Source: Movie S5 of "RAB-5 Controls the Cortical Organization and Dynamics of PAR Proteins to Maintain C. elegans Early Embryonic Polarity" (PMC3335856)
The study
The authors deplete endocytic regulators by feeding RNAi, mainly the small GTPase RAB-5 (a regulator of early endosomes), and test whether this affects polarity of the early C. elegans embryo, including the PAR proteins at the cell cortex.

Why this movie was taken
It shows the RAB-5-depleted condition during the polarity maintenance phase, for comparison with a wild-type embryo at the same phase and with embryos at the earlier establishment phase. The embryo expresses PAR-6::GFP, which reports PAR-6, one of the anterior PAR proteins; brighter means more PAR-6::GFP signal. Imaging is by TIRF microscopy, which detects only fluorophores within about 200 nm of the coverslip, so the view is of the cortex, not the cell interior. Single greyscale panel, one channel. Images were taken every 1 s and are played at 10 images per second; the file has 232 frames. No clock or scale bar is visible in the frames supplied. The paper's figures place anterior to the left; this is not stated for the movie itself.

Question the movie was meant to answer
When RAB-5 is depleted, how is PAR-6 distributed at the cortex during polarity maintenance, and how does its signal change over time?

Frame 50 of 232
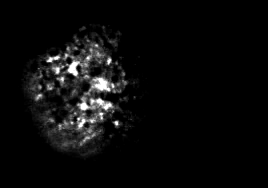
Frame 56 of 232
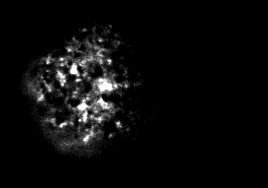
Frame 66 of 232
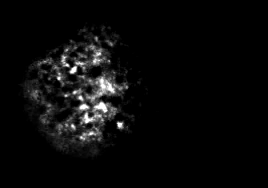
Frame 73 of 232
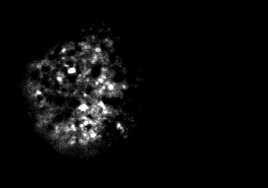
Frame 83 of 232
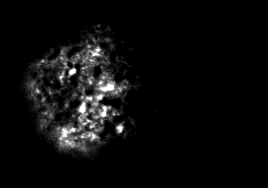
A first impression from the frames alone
An isolated PAR-6 site at the posterior border is reused for about 85 s and creeps slightly posteriorly. Seen: the border cluster appears by frame 47 and recurs at almost the same place in frames 56, 66, 79, 83, 93, 99, 113, 119, 128 and 132 while it brightens, frays, breaks into grains and re-forms. The notes treat these as separate episodes. Together they look like one site lasting much longer than the 17 to 24 s pattern half-decay in the summary. Between frames 47 and 93 it shifts slightly away from the domain. Inference: a local scaffold, a membrane ridge touching the coverslip, or PAR-6 on a structure such as a stalled endosome under the membrane could anchor it. If this is PAR-2 territory, it would be a lasting local failure of PAR-6 exclusion. Known: posterior PAR-1 normally opposes the anterior complex, but the PAR-2 boundary is not shown here.

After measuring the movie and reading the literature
Long-lived PAR-6 patch at the domain edge
In one RAB-5-depleted worm embryo, one patch of the polarity protein PAR-6 at the edge of its territory stays near one spot for over a minute and a half while flickering; untreated embryos also hold long-lived PAR-6 patches, though no equally isolated edge patch was counted in the one untreated embryo of the same phase, so neither its cause nor a link to RAB-5 is shown.

What cannot be tested comes first. One channel shows neither the PAR-2 boundary, nor membrane height, nor endosomes, and there is one embryo per condition. Cause and any role of RAB-5 are untested.

What is seen: one patch of PAR-6 at the posterior rim is a single feature, not a series of unrelated episodes. It is linked without a missed frame from 1 to 139, and for 119 s (frames 17-135) at a stricter threshold, against at most 17 frames in shuffled nulls. Its bright life is shorter, about frames 47-98, with peaks near 62 and 78, then fraying and a weak revival. The identity before frame 17 is doubtful.

It moves about 8 pixels posteriorly by frame 112, then partly returns. The adjacent notch shares the x creep; the lower domain hardly does and the upper border does not. This is a local, reversible shift.

It sits at the rim, with 10-27% of border rows reaching farther posterior. The anterior gap was dark at frame 1, filled to 0.71 of domain level at frame 21, and emptied to about 0.05 by frame 53. I read the site as a surviving piece of the rim, isolated as the gap deepened, but only at about 45%. The early darkness speaks against a simple remnant. So does a 1.6- to 2.1-fold rise in integrated signal with growing area, which the domain does not share. A membrane contact or an actively reloading scaffold remain live alternatives; a topology caveat and a PAR-3 feedback mechanism are published.

Persistence alone is ordinary: the longest tracks in the other PAR-6 movies are 197, 133 and 194 s. Isolation at the rim is less common. Among tracks of 50 s or more, isolated rim sites number 2 of 11 in this movie, 0 of 19 in wild-type maintenance, 0 of 18 in rab-5 establishment and 2 of 41 in wild-type establishment. Wild-type maintenance has one near miss, 72 s with gap 0.14; looser linking gives 2 in rab-5 establishment. Wild type can therefore make such sites, but the phase-matched count neither confirms nor refutes a RAB-5 effect.

The paper reports slower PAR-6 and visible gaps, with histograms ending at 30 s. Figures 2, 4 and S4 add no such site. Cluster tracks in 180 s averages are already published. What is left as new is one long-lived edge patch in one embryo: real, but modest.

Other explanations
1. Membrane ridge or changing coverslip contact, about 25%. For: 200 nm TIRF depth; integrated signal and area rise together and bursts are brief; PMC6679585 shows topology mimicking enrichment in zygotes. Against: no membrane channel; those filopodia are transient in establishment, and this is maintenance.
2. A stable cortical scaffold actively reloading PAR-6, about 20%. For: integrated gain 1.6- to 2.1-fold, bursts at 62 and 78, revival at 118-132; PAR-3 oligomer feedback is published. Against: no PAR-3 or recovery data; fixed-pixel half-decay within the domain's range; revival is weak.
3. Stalled endosome or clathrin structure, about 5%. For: PAR-6/CHC-1 co-localization 38.1% in rab-5(RNAi) (Fig. 4B). Against: about 5-6 px wide, fragments into grains; isolated long-lived rim sites also occur in wild-type S1; no marker here.
4. Failure of exclusion in PAR-2 territory, about 3%. For: rim position, dark gap. Against: 10-27% of border rows extend farther posterior; Fig. 2B shows PAR-2 domain size unchanged in rab-5(RNAi) at pronuclear meeting. Untested here.
5. Separate chance episodes, about 2% for frames 17-98. Against: shuffled nulls at most 17 frames. The weak revival could be new material.

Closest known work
Nearest: PMC3335856 (source, opened): same protein, condition and phase; longer PAR-6 residence and PAR-6 gaps. Left as new: one rim patch tracked for 119-165 s, beyond the plotted 30 s.
PMC5563072 (opened, passages): PAR-3/PAR-6/PKC-3 clusters seen as tracks in 180 s time-averages. Same: persistent clusters. Differs: wild-type establishment flow, not a stationary patch in maintenance.
PMC11383301 (opened, passages): PAR-3 oligomers near steady state in maintenance, negligible dissociation above 3 subunits, self-reinforcing recruitment. Same: a possible mechanism. Differs: PAR-3, no RAB-5 depletion.
PMC6679585 (opened, passages): filopodia create apparent enrichment. Same caveat; different phase and structures.
PMC4319824 (opened, no passage on TIRF, residence or puncta). PMC10238861: search result only, not opened.

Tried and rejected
Withdrawn from my first version: (a) that the wild-type maintenance 197 s site is at the domain edge: 79% of border rows extend beyond it; its earlier edge label was row-specific; (b) that the strip was simply continuous early: it was dark at frame 1; (c) that the first reader's wild-type refutation is met: lifetime is, the phase-matched isolated rim form is not; (d) that the creep is shared with the domain: only the notch shares the x creep.
An edge test using the frame median found no rim site in S2 because the wild-type posterior haze passed as edge; redone with a 99th-percentile reference.
Rejected: chance linking, whole-embryo drift, global light change. Compaction alone: integrated signal rises too, though a 17x15 px window may include neighbours.
Unresolved: PAR-2 boundary, membrane, endosome. My track lengths are not comparable with the paper's residence times.

